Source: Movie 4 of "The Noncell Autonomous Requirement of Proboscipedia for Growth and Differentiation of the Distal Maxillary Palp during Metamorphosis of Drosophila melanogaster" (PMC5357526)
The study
The authors ask what the HOX protein Proboscipedia (PB) does in development of the adult Drosophila maxillary palpus (distal palp plus proximal socket) during metamorphosis, and how it relates to secreted growth factors such as Hedgehog (HH).

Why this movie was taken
A wild-type and a pb27/pb20 (pb mutant) animal were mounted side by side as prepupae and filmed live through metamorphosis. hh-GAL4, a GAL4 insertion in the hh locus, drives UAS-YFP (yellow; reports hh-GAL4 activity). Ubi-GFP (green) marks all cells. Four panels, left to right: GFP wild type, YFP wild type, YFP pb, GFP pb. Anterior is at the top. The two animals are synchronised at head eversion. The clock (h:min:s) runs from 08:37:30 before head eversion (BHE) to 16:32:30 after it (AHE); images were taken about every 2.5 min. No scale is given.

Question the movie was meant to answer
Where and when is hh-GAL4 active during metamorphosis, and how do wild-type and pb mutant animals compare?

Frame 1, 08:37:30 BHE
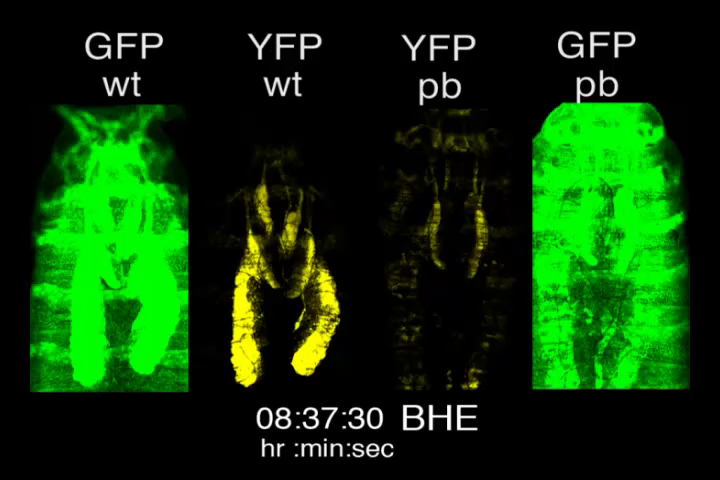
The system is a fly rebuilding its body inside the puparium. Larval tissues still occupy much of the prepupa, while imaginal discs prepare to turn outward and form adult structures. The maxillary palp comes from the eye-antennal disc, which remains inside until head eversion pushes the head out. In other discs, posterior-compartment cells make HH, which signals to anterior neighbours. PB gives the palp its identity, so the comparison asks whether losing PB changes where or when hh-GAL4 is active as the palp forms.

More than eight hours before eversion, neither animal has an everted head or a recognisable palp. Ubi-GFP shows tissue throughout both bodies. In the wild type, the strongest YFP fills two long lobes whose large, outlined cells fit larval salivary glands. Many P{GawB} GAL4 insertions are expressed in this gland, possibly through a cryptic enhancer in the vector (PMC12071433), and pb-GAL4 animals in the same study also have very bright glands. This signal therefore need not report hedgehog transcription. The smaller paired bodies ahead of the glands and over their front ends, with thread-like anterior connections, could be discs or other larval tissue.

The pb animal has dimmer, slender paired structures and faint segmental signal. This cannot yet be attributed to PB loss: it is one animal, and mounting depth or stage may differ. YFP also persists after GAL4 activity ends.

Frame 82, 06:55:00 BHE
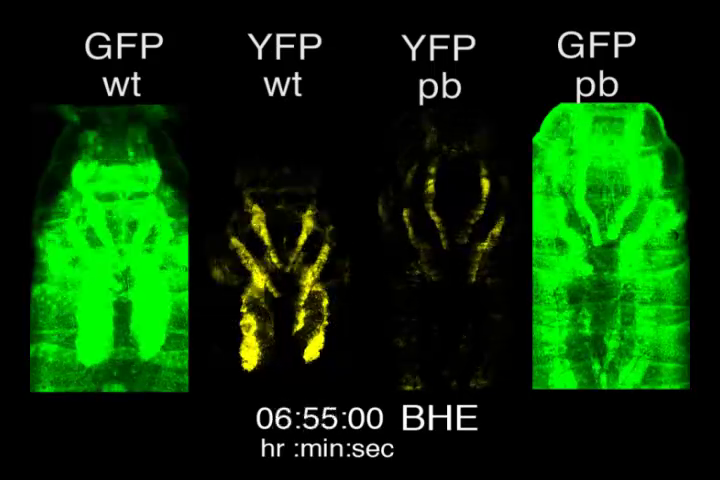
The leg imaginal discs are probably unfolding into tubular legs. In wild type, the paired bodies ahead of the glands resolve into two slender pairs angled backward toward the midline, and in the pb animal a second pair becomes distinct beside the first. This layout fits the first and second legs, so the earlier paired bodies are better read as leg discs than as other larval tissue. Their YFP probably marks posterior-compartment cells, where hh is known to be active. In other studies, ecdysone drives leg eversion at about this stage through cell-shape change and rearrangement.

The wild-type anterior tissue draws back late in the interval, leaving the front of the case dim in Ubi-GFP. The glands' YFP area shrinks, but their Ubi-GFP bulk persists, so they have not been destroyed; reporter decline or a shift in depth could explain this. Both genotypes make similar leg patterns, while no palp is visible yet, so PB's role there remains untested.

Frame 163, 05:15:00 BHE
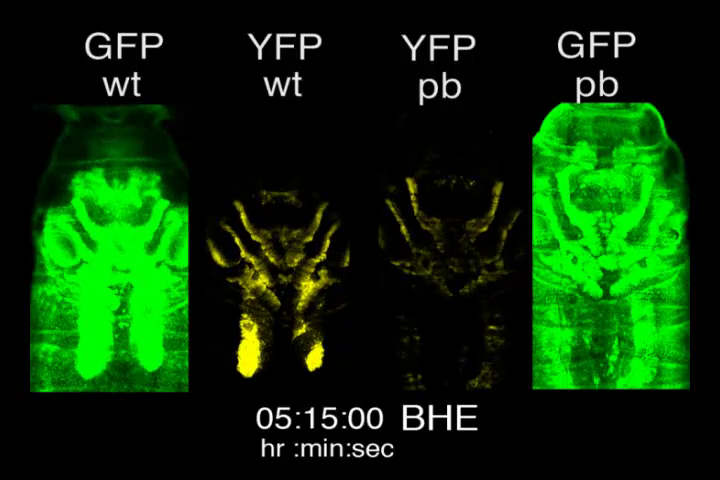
The imaginal discs are rapidly reshaping and beginning to assemble the adult thorax. In wild type, the hh-GAL4 stripes of both leg pairs swing and bend between about 06:20 and 05:50, then settle as narrow bands broadening toward the midline. That broadening probably marks proximal leg and ventral body-wall epithelium spreading to meet its neighbours. An oval body now lies beside the second leg with YFP along one edge, probably a wing with its posterior compartment labelled; YFP tissue farther back may include third legs.

The pb legs reach a similar arrangement slightly later, and pb anterior tissue draws back only around 06:00, after the wild type had done so. Alignment at head eversion therefore does not equalise earlier steps, but one animal per genotype cannot make this lag a PB effect. Leg eversion clearly proceeds without normal PB function.

A small transverse YFP patch ahead of the first legs in both animals may be head or mouthpart tissue; no palp is identifiable.

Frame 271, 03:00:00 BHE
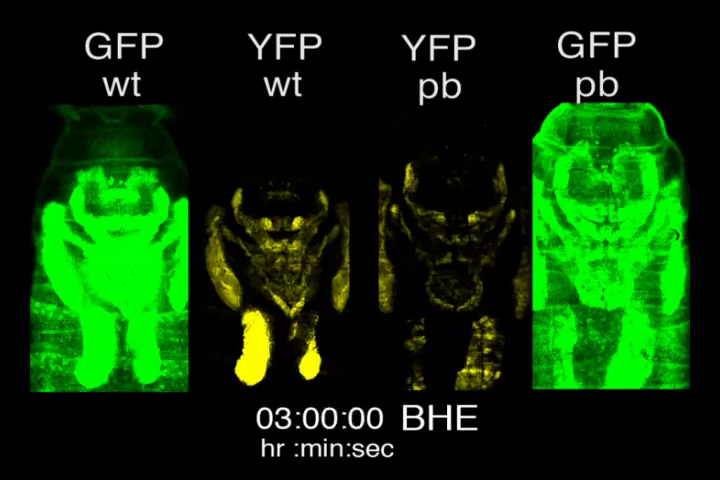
The discs are completing their shift from pockets to external appendages. In wild type, the wing elongates backward beside the legs mainly before about 04:00, and YFP spreads from one edge over a long blade-like surface. Growth or turning of already labelled tissue could explain this without new hh-GAL4 activity. The YFP stripes behind the legs swing together and meet in a midline V by about 04:07, while Ubi-GFP tissue closes the gap between the glands; the appendages and ventral epithelium are probably extending and closing together. My assignment of the broad medial stripe ends to proximal leg is now less secure, since they could include distal leg.

The pb animal also forms wings and a V. Its stripes near the midline by 04:40, no later than in wild type, and are already bowing into a U by about 04:10, so the earlier lag has closed. Both animals gain paired medial YFP spots. PB is therefore not needed for these broad movements. YFP strengthens in blocky, large-celled pb tissue resembling salivary glands, and the same lobes become more solid in Ubi-GFP, so the gland is at least partly coming into view. Gland labelling is probably shared but weaker. No palp is identifiable yet.

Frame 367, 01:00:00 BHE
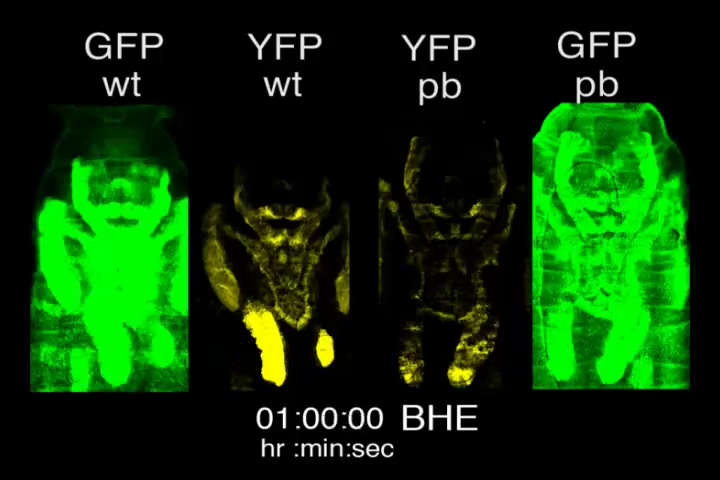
The animals spend most of this interval holding their new appendage layout, then begin shifting anterior tissue as head eversion approaches. Legs and wings barely change until about 01:40. After that, the lateral anterior tissue extends forward in both animals, clearly in pb by 01:17 and in wild type by 01:00. A rounded medial body also becomes distinct in Ubi-GFP. In other work, muscle contraction and internal pressure drive eversion, so this may be preparatory movement, but neither head is out.

The wild-type paired medial YFP spots spread into bands along a widening dark slit, and pb has a similar slit. It could be an opening between head and thoracic tissue, though its identity is uncertain.

The wild-type glands tilt and shift but stay intact, consistent with salivary gland destruction normally following eversion. YFP strengthens in pb gland-like tissue while dimming in the trunk, and the pb U flattens late. Displacement or depth could explain this, so it is not evidence of altered hh-GAL4 activity. No palp is identifiable.

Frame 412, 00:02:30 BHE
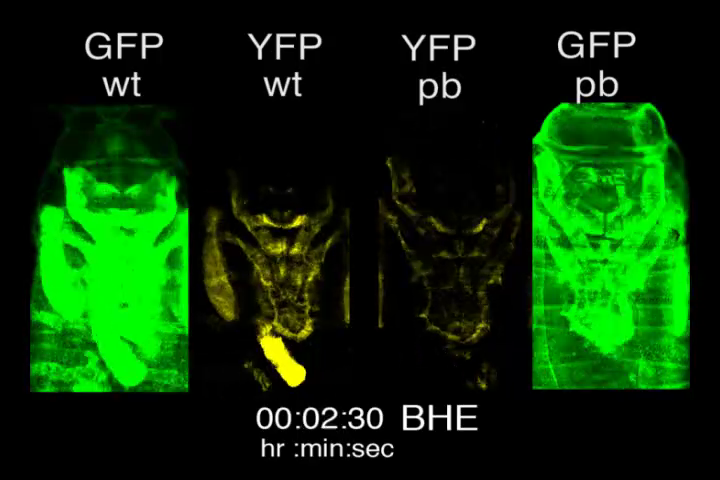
Both animals are entering the abrupt mechanical phase just before head eversion. The thorax and appendages hold nearly steady until about 00:10, then reorganise by 00:02:30. In pb, the lateral anterior lobes pull backward and a clear space opens ahead of them. The wild-type front edge, wing and leg region also move slightly back. In other work, the prepupa withdraws from the front of its case before abdominal contractions drive the head out, and this fits.

In wild type, the medial YFP bands have already joined into a continuous arc by about 00:30 while the slit behind them is still open; the slit narrows only in the last minutes, as the rounded medial body gives way to paired lobes with a midline notch. The tissues around the future head opening are probably folding or being displaced. The midline V or U deepens and rounds in both animals.

The glands move earlier than the thorax. The pb gland-like lobes shorten and slide backward mostly between 01:00 and 00:20, in YFP and Ubi-GFP together, favouring displacement over reporter shutdown. One wild-type gland swings toward the midline and the other leaves view. Such movement is unlikely to reflect new hh-GAL4 activity. Neither head is out, and no palp is identifiable.

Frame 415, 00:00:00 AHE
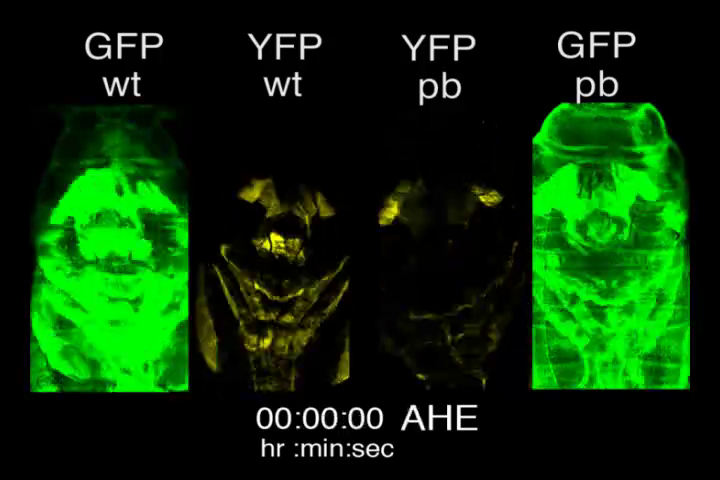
Head eversion has happened: within one 2.5-minute interval, both animals turned their internal head sacs outward. They coincide because the two recordings are aligned on this event, but each one is this fast. In other work, abdominal muscle contractions raise internal pressure and force the head out. Here, broad Ubi-GFP lobes, probably antennae and head capsule, appear around medial mouthpart tissue, while the legs, wings and midline U move backward and the wild-type gland leaves its place behind the thorax.

The wild-type YFP arc appears to survive behind the new head, followed by the paired spots, so it more likely marks the thoracic front edge than head tissue.

YFP-labelled tissue appears laterally on both heads, where pb-GAL4 animals of the same study carry rounded pads that are probably antennae. This is too fast for new GAL4-driven expression, so eversion exposed cells that were already labelled. Wild type also has a strong medial patch among the mouthparts, while the pb mouthparts show Ubi-GFP but almost no YFP. PB also patterns the labial appendages, so this could be a real difference. However, pressure could also have pushed salivary gland tissue, bright in wild type and dim in pb, toward the head. PB is not needed for eversion itself; the palp is not yet securely identifiable.

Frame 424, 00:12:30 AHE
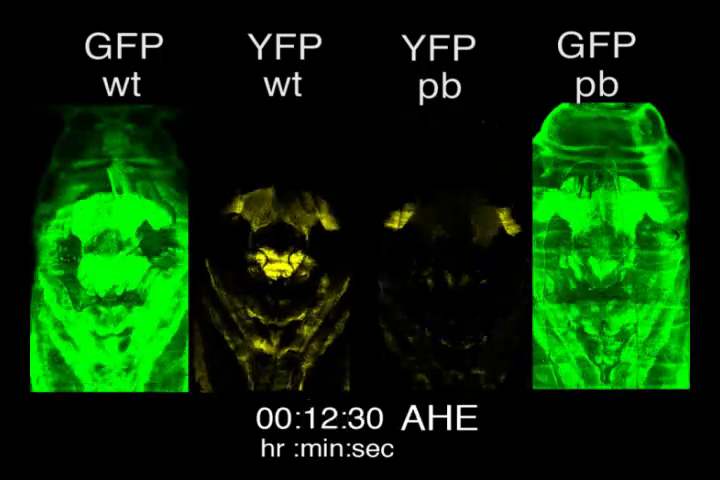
The newly everted heads are settling, probably still being inflated and unfolded by internal pressure. In wild type, the head's front edge flattens and moves back, while the lateral YFP patches, probably antennal, open into broad sheets with brighter outer edges. In both animals the thoracic YFP arc continues backward, and the wild-type wing slides largely out of view, consistent with the appendages extending along the abdomen as pressure fills them.

The wild-type medial YFP patch becomes brighter and more symmetrical within minutes, too fast for new hh-GAL4 activity, so labelled tissue is moving into view. It could be unfolding proboscis epithelium, with the curved dark boundaries as folds. It could also be salivary gland driven forward into the head: in pb-GAL4 animals of the same study, the bright glands stay visible through eversion and come to reach the mouthparts. The tissue outside the dark boundaries lies where that study marks the palps, so it may include palp, but no outline is secure.

The pb mouthparts resolve into a wedge flanked by smaller lobes, with only faint YFP flecks. Their YFP is at least tenfold below wild type, against about twofold for the lateral head, so generally weak labelling does not explain the gap. Dim pb glands could.

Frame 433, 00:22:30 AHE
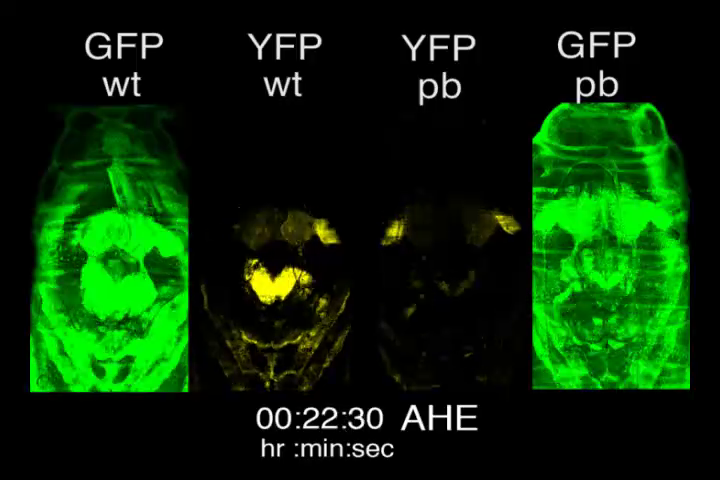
The everted heads are still settling, moving backward as labelled tissue gathers at the wild-type mouthparts. The patch there merges into a strong V notched at the front, mostly by 00:20, and its curved dark boundaries are pushed to the margins. Minutes are too short to credit new hh-GAL4 activity. The V now reaches a brightness that only the salivary glands showed before eversion, so it probably contains gland tissue arriving in the head, although paired labelled labial primordia brought together by flattening folds remain possible. One lateral YFP patch fades as that side of the head recedes in Ubi-GFP, so the head has probably tilted.

The thoracic arc also moves back, and a YFP midline with side branches sharpens behind it, perhaps the borders of leg bases.

In pb, a faint YFP V emerges along the central wedge. Whichever tissue forms the wild-type V, the mutant has a much dimmer counterpart, just as it had dimmer glands. Lateral pb tissue spreads obliquely backward with a YFP fleck. It could be palp or labial tissue; neither animal yet shows a secure palp.

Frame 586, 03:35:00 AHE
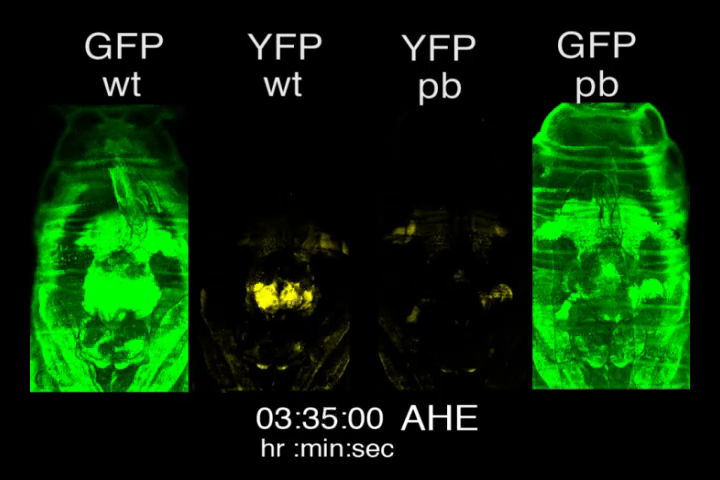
The heads leave the fast, pressure-driven phase and enter slow tissue remodelling. Most displacement is over by 00:57: the wild-type thoracic arc has gone from view while the paired medial spots persist, and lateral head YFP has dimmed in both animals. This early, shared dimming followed by stability suggests settling or a depth change better than hh-GAL4 shutdown.

The bright wild-type V then shrinks over hours. It loses its backward tip, mainly after 02:30, becoming a transverse band of clumps by 03:35, with at least two fifths of its YFP gone while lateral head and thoracic YFP hold steady. Salivary gland death after the late-prepupal ecdysone pulse (PMC5345709) could explain this selective loss, and comparably bright patches fade after eversion in pb-GAL4 animals. Contraction, folding or reporter decline in labelled epithelium is also possible. Labelled tissue at the margins lies where that study marks the palps.

In pb, paired lobes now flank a narrow central body, one with a YFP-marked, ridged end, and the central YFP V shrinks to flecks. Loss of pb turns labial palps partly into first legs and leaves small maxillary palps (PMC8580299), so the lobes may be leg-like labial appendages with or without maxillary tissue. Neither animal has a secure palp outline.

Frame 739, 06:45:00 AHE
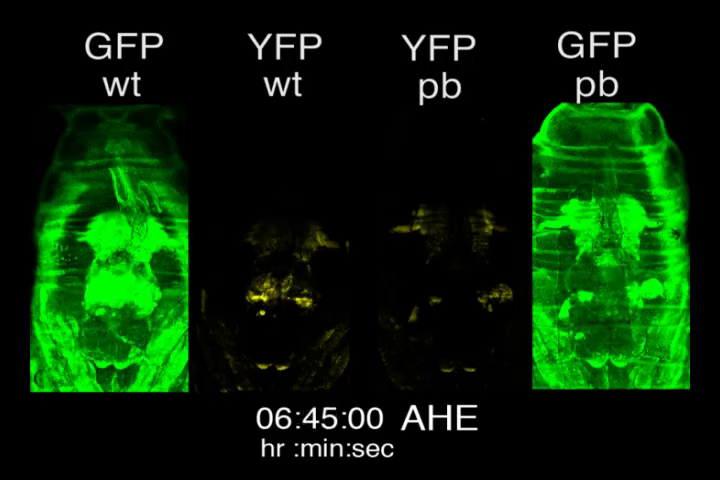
The wild-type mouthparts lose most of their bright central YFP and keep a lateral pair. The band breaks up and dims mainly between about 04:05 and 05:42, falling by roughly three fifths and leaving two transverse lateral bars and a diffuse, mottled centre. Ubi-GFP tissue stays broad and lateral head YFP holds steady, so general bleaching is unlikely. Removal of dying salivary gland tissue fits this time and selectivity; declining hh-GAL4 activity in mouthpart epithelium, or folding out of focus, is also possible. The bars are more likely epithelial, and they lie where pb-GAL4 animals show the palps beside the labial tissue. A compact YFP spot appears behind one bar from about 05:42, probably a small cell cluster or fragment.

Behind the mouthparts, Ubi-GFP clumps round up, scatter and largely clear by 05:12. These may be fat body cells, which begin separating before eversion (PMC8464599), or gland fragments.

In pb, lateral head YFP, probably antennal, rises by about a third by 06:12 while wild type stays flat, perhaps through tissue gathering or turning. The lateral mouthpart lobes keep their YFP, and one now appears as two labelled pieces, compatible with a jointed, leg-like appendage but not proof. Central Ubi-GFP tissue shifts forward and dims. Neither animal has a secure palp outline.

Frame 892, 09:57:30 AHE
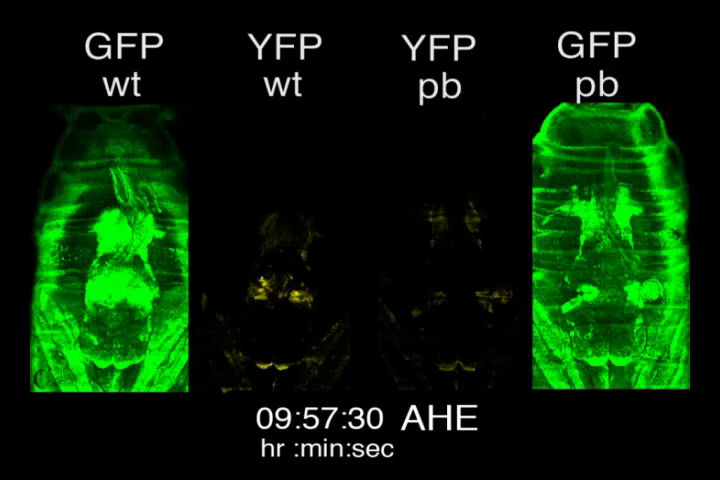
The head epithelia are condensing slowly in both animals, perhaps drawing away from the pupal cuticle (apolysis), though no detached cuticle is resolved. The anterior paired lobes with tapering side projections are probably antennae with aristae. They draw toward the midline and the projections thin, mostly after 07:30, so that their YFP span roughly halves and their YFP falls to about a third in both genotypes. The antennal pads of a pb-GAL4 animal in the same study also move medially during this part of pupal life. Reporter decline may add to tissue withdrawal.

The wild-type mouthparts shorten from behind into a transverse band, exposing speckled tissue, probably thorax. Their lateral YFP bars persist while the spot behind one is lost, and by 09:57:30 each bar carries more than one stripe. In the pb-GAL4 animals the palps are parting from the labial lobes at about this time, so the stripes may belong to both.

In pb, the two pieces of one lateral lobe join by about 08:20 into a bent appendage, while its inner piece gains a double YFP stripe. It could be one leg-like labial appendage or labial and maxillary parts lying together. Its partner keeps a narrower YFP band. Central pb tissue disperses into specks, perhaps fat body cells.

The paired thoracic YFP spots extend toward the midline in both animals, so this change does not require PB.

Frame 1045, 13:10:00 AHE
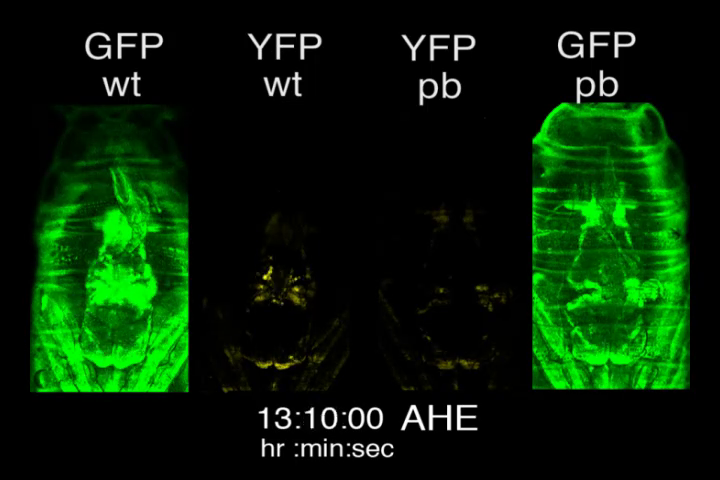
The mouthpart epithelia are separating into a forward and a rear pair in both animals. In wild type, the solid Ubi-GFP band becomes notched and frayed from about 11:35, and by about 12:10 the lateral YFP bars have split into four arms, one forward and one rear on each side. In pb-GAL4 animals of the same study, the marked palps stand forward of the labial lobes at this stage, so the forward arms probably belong to maxillary tissue and the rear arms to labial tissue. The bright YFP specks ahead of the arms vary between times, so they could be labelled fold tips or cell fragments, perhaps taken up by hemocytes, rather than a stable new domain.

In pb, a compact YFP spot separates from the inner end of each lateral lobe by about 12:50, forming a forward pair. Behind it, the bent appendage thins to a wavy outline with fragmented YFP, while its partner stays ridged and labelled. The forward pair may be the reduced maxillary palps of the mutant, and the rear structures leg-like labial appendages.

Antennal YFP falls in both animals, to about a quarter in wild type and two fifths in pb. Over the same hours the paired thoracic spots flatten into a transverse line whose YFP roughly doubles, so bleaching cannot explain the antennal loss. hh-GAL4 activity may be changing by region, although movement toward or away from view could contribute.

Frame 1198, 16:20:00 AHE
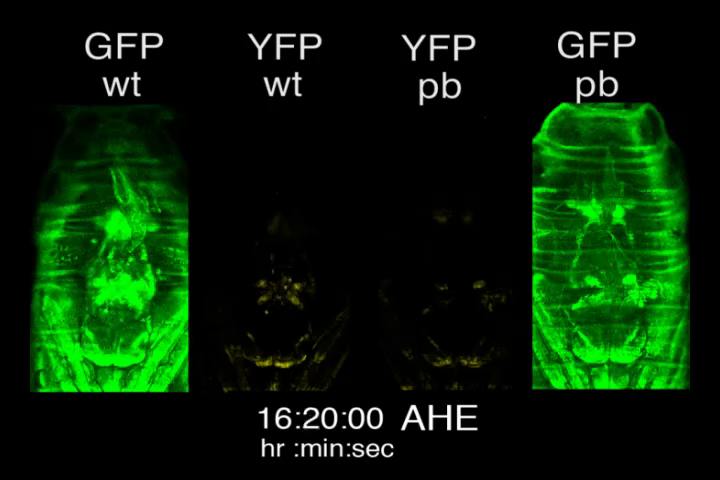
The forward and rear mouthpart pairs keep their places while the head condenses further. In wild type, the four hh-GAL4-labelled arms are already in position at 13:10 and stand out more clearly as the specks between them thin out, while Ubi-GFP tissue narrows modestly. Their layout still matches the palps and labial lobes of pb-GAL4 animals, so the forward arms are probably maxillary, although hh-GAL4 marks only part of any palp and gives no full outline. The specks ahead of them keep changing position and become sparser, so they are more likely loose cells or debris, perhaps inside hemocytes, than fold tips.

In pb, the compact forward pair persists and moves slightly forward from the structures behind. The bent appendage's wavy outline shortens and its YFP shrinks to remnants, beside the ridged, still-labelled partner. Shrinkage inside the cuticle fits. The mutant therefore retains both a forward and a rear labelled pair, in an altered layout.

Mouthpart YFP falls by about two fifths in wild type and a quarter in pb, and antennal YFP at least halves in both. The thoracic line instead brightens by at least half, and oblique YFP bands running forward from it strengthen, probably leg bases or ventral thorax reshaping without needing PB.

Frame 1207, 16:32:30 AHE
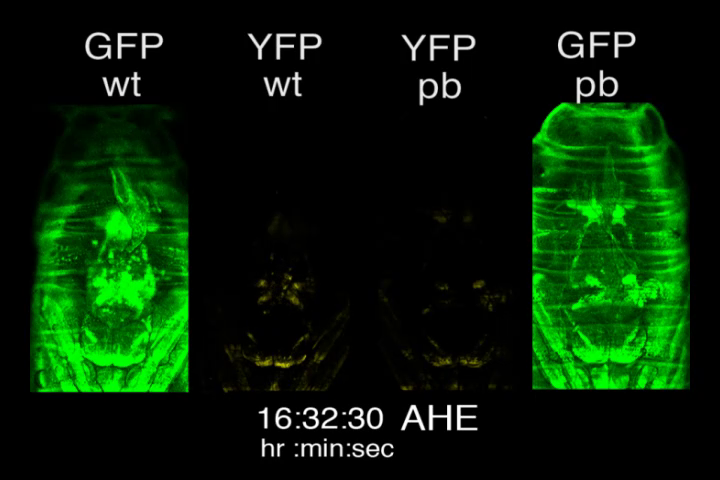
The mouthpart and thoracic epithelia hold their shape over these last 12.5 minutes, which fits remodelling that now takes hours. The wild-type four-armed hh-GAL4 pattern, the mutant's compact forward pair and ridged partner, and the thoracic line and oblique bands all stay in place. Only the small YFP specks around the wild-type arms rearrange from one time point to the next, and several stand ahead of the arms by 16:27. Their movement past a fixed epithelium supports loose cells or debris, perhaps carried by hemolymph or hemocytes.

By the end, both animals keep hh-GAL4-labelled cells in mouthparts, thorax and legs, so PB is not required for this labelling in general. Both also have a forward and a rear labelled mouthpart pair, probably maxillary and labial, but in the mutant the pairs are dimmer, set farther apart and attached to altered appendages. Changed appendage identity could explain this. With one animal per genotype, a long-lived reporter and palps recognised only by position, a palp-specific effect of PB on hh transcription remains unproven here.

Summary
The fly turns imaginal discs into adult appendages, then everts its head and refines it. Before eversion, hh-GAL4 labels probable legs from 06:55:00 BHE, then wings and ventral thorax; these discs spread and meet at the midline by about 04:00 BHE in both animals. Salivary glands are also labelled, strongly in wild type. Layout then holds until anterior tissue shifts after 01:40 BHE. Each head everts within one 2.5-minute interval ending at 00:00:00, the event on which the animals are aligned, probably driven by internal pressure. A strong YFP V then gathers at the wild-type mouthparts, faint in pb, and may be largely salivary gland pushed forward; it fades between about 02:30 and 05:42 AHE while other labelling holds. What remains is epithelial: lateral bars (06:45), then a forward and a rear arm on each side by about 12:10. The pb animal keeps labelled lateral lobes, and a compact forward pair separates from them by about 12:50. Antennae draw to the midline and lose YFP, while a thoracic line brightens in both.

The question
The movie answers partly. hh-GAL4-labelled cells appear in legs, wings and thorax before eversion (01:00:00 BHE), in probable antennae and mouthparts after it (00:12:30 AHE), and in mouthparts and thorax to the end (16:32:30 AHE). By position, matched to palps marked in pb-GAL4 animals of the same study, the wild-type forward arms are probably maxillary and the rear arms labial. The pb animal also has a forward and a rear pair, dimmer and on altered appendages, as expected if pb loss leaves small palps and leg-like labial palps (PMC8580299). Altered identity could explain this without direct PB control of hh. The larger early difference, the wild-type V, may reflect gland labelling. When activity starts or stops is unclear because YFP persists, but late antennal loss alongside thoracic gain argues against bleaching.

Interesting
1. The wild-type V reaches a brightness otherwise seen only in salivary glands, appears within 20 minutes of eversion and fades selectively. It may be gland tissue displaced and then destroyed, not proboscis expression. I am moderately sure. Test: mark glands with an independent gland reporter during eversion, and detect hh RNA in dissected labial tissue.

2. One pb lateral lobe becomes a bent, YFP-labelled appendage by 09:57:30 AHE, and a compact forward spot separates from it by about 12:50. These could be a leg-like labial palp and a reduced maxillary palp, each keeping a labelled domain. The separation is clear, the identities less so. Test: trace labial and eye-antennal disc lineages in pb mutants, stain for Engrailed and Distal-less, and examine the adult.

3. Small YFP specks rearrange around the stable wild-type mouthparts between about 13:10 and 16:32:30 AHE. They may be labelled fragments carried by hemocytes, perhaps from dying glands, or free debris. Their movement is fairly secure, their identity a guess. Test: image faster with a hemocyte marker and a caspase reporter, then block cell death in the glands.

